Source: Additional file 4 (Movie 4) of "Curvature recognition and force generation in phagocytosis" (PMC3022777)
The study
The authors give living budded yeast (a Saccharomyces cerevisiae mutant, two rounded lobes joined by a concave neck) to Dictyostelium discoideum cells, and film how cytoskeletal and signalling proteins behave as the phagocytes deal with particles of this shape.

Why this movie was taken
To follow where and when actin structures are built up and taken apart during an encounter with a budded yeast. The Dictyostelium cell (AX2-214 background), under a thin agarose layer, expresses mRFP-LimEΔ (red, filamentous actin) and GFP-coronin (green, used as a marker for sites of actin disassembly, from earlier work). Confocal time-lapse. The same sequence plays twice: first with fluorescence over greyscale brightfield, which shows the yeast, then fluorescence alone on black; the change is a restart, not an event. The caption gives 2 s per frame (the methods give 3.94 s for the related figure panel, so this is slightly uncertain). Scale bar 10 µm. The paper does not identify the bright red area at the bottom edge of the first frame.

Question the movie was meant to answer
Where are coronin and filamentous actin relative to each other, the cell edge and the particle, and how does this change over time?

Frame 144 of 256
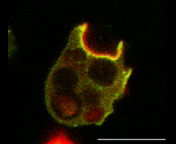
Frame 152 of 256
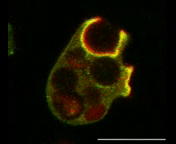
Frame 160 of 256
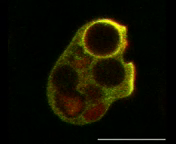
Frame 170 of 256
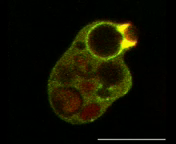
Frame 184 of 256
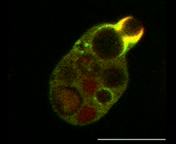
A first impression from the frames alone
The larger lobe's coat turns over as one domain while the cup is still open, with a sharp boundary at the neck. Seen: the cup floor keeps its actin-rich particle-side band from frame 129 to about 154. The far-side stretch is built only at about 152-157. Yet by frame 168 both are mainly coronin-labelled, while the neck and bud side become intensely actin-rich. A segment about 10 frames old and one more than 25 frames old therefore switch at nearly the same time. This argues against coat age alone as the timer, although the later loss of coronin does begin on the deep side. Established: in other phagocytosis work, PI lipid changes and actin loss usually follow phagosome closure. Here the bud is not enclosed until about frame 195, so the lobe's membrane should still be continuous with an open cup. Inference: arrival of the rim at the concave neck may trigger a lobe-wide switch, with the dense collar acting as a diffusion barrier that separates an 'already closed' signalling domain from an active one.

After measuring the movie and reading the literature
Engulfed yeast half loses actin before uptake ends
In one amoeba swallowing a budded yeast, actin around the half already inside fell within about ten frames, on old and new parts alike, as the rim reached the waist and before the bud was covered; counting three other cells, such nearly joint loss was seen in 2 of 4.

What could not be tested comes first. No movie measures membrane diffusion, perturbs arrival at the neck, or gives a volume, so barrier and trigger remain conjecture. Near-joint actin loss was seen in 2 of 4 cells; the other two went against it.

A Dictyostelium cell swallows the larger lobe of a budded yeast, reaches the narrow neck, then covers the bud. Following the coat round that lobe, the rim took over 27 frames to travel from floor to neck, yet the actin label was half lost around the measurable contour within frames 154-164. Floor coat at least 25-30 frames old and far-side coat 7-12 frames old thus declined within about ten frames, floor first. Fixed local age predicts a slope of 1 between arrival and loss; three definitions gave 0.10-0.28, from few, neighbouring angles. The coat turns green because actin leaves: coronin does not increase on the floor, and leaves the deep side at about 181-185.

Artefact is unlikely but not excluded. The large section shift follows the loss, though the fitted radius rose by 1.5 pixels at its onset.

Other cells limit the claim. An actin-poor lobe beside an actin-rich open neck appears in Movies 2, 3 and 8. Only Movie 2 repeats near-joint loss, after the rim reaches the neck. In Movie 3 sectors lose actin in sequence; in Movie 8 the floor is depleted before the neck is reached.

The proposed meaning is weaker still. A separate ruffle loses actin while the neck gains it, so cell-wide redistribution is a serious rival to a lobe domain. Nor does a stalled lobe resemble a closed phagosome: in Movie 3 one enclosed particle lost the PIP3/PI(3,4)P2 probe in about eight frames while the stalled lobe in the same cell kept it. That is one particle, which moved at the time, and the stalled lobe's signal later declined too.

Figure 3a shows this cell, and its legend describes layering, later actin disassembly and coronin dispersal, but not the lobe's earlier loss. I opened Figures 3, 5 and 6; Figures 2 and 4 I know only from text. The nearest paper opened describes macrophages stalled on Candida hyphae: an actin cuff, an actin-poor open phagosome and a demonstrated barrier. What is left as new is the timing relative to coat age, in one cell with one partial repeat: modest, real as far as measured, cause unknown.

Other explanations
Probabilities overlap.
1. Cell-wide redistribution of actin to the neck, not a lobe domain (0.4). For: the ruffle declines in the same frames while the collar gains; total excess LimEΔ dips from 774 (152) to 492 (164) and recovers. Against: ruffles are short-lived anyway; free actin was not measured.
2. Coat age or a floor-to-rim wave (0.35). For: floor-first order in Movie 4, the sequence in Movie 3, the early floor depletion in Movie 8. Against: slopes far below 1 in Movie 4, and Movie 2.
3. Diffusion barrier at the collar (0.2, untested). For: PHcrac drops at the neck in Movie 2, 97 to about 55; a cuff barrier is shown in macrophages. Against: local enzymes or curvature could make the same boundary.
4. 'Already closed' signalling domain (0.1). Against: in Movie 3, one enclosed particle loses PHcrac between frames 61 and 69 (bright pixels 394 to 68) while the stalled lobe holds (213 to 266). Limits: one particle, which also moves at 66-68; the stalled lobe itself declines to 131 by frame 109. The paper places PI(3)P after closure.
5. Section or fitting artefact (0.15). For: radius changes 15.5 to 17 px at the onset. Against: lobe and neck change in opposite directions, and cell area is steady (5823 at 152, 5811 at 162).

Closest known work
PMC5897098 (opened at passages), nearest: macrophages stalled on Candida hyphae have an F-actin cuff at the neck and a base 'virtually devoid of F-actin'; the open phagosome holds PIP3 and PI(3)P behind an inner-leaflet diffusion barrier shown by FRAP. Same: open phagosome, actin-poor interior, actin-rich neck. Different: macrophage, long-lived state, PI(3)P acquired, formin dependent. Left as new: the timing of actin loss against local coat age and neck arrival, in one cell with one partial repeat.
PMC3694848 (opened at passages): BTK and Vav1 in cuffs around hyphae; no such timing in the passages read.
PMC2851664 (opened at passages): same laboratory; coronin at the sides and bottom of the cup, actin ring around PIP3-rich membrane; no lobe timing in the passages read.
PMC4634337 (not opened; abstract): RhoGAPs end actin assembly during large-particle uptake; a possible mechanism.
PMC7614961 (not opened; abstract): macropinocytic cups built on PIP3 domains.

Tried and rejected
- First timing script failed; rerun with three band definitions, which disagree at 210-240°.
- Bleaching: handled by cytoplasm normalisation.
- Late section shift: follows the loss; a smaller radius change at the onset remains open.
- 'Coronin replaces actin': rejected on the floor.
- 'Already closed' lipid state: disfavoured by one enclosed particle in Movie 3, not excluded.
- General synchrony across cells: rejected by Movies 3 and 8.
- Movie 6: one fluorescence channel, crowded, unreadable for this.
- Offset between the two labels: 0-1 px at most positions, too small to use.

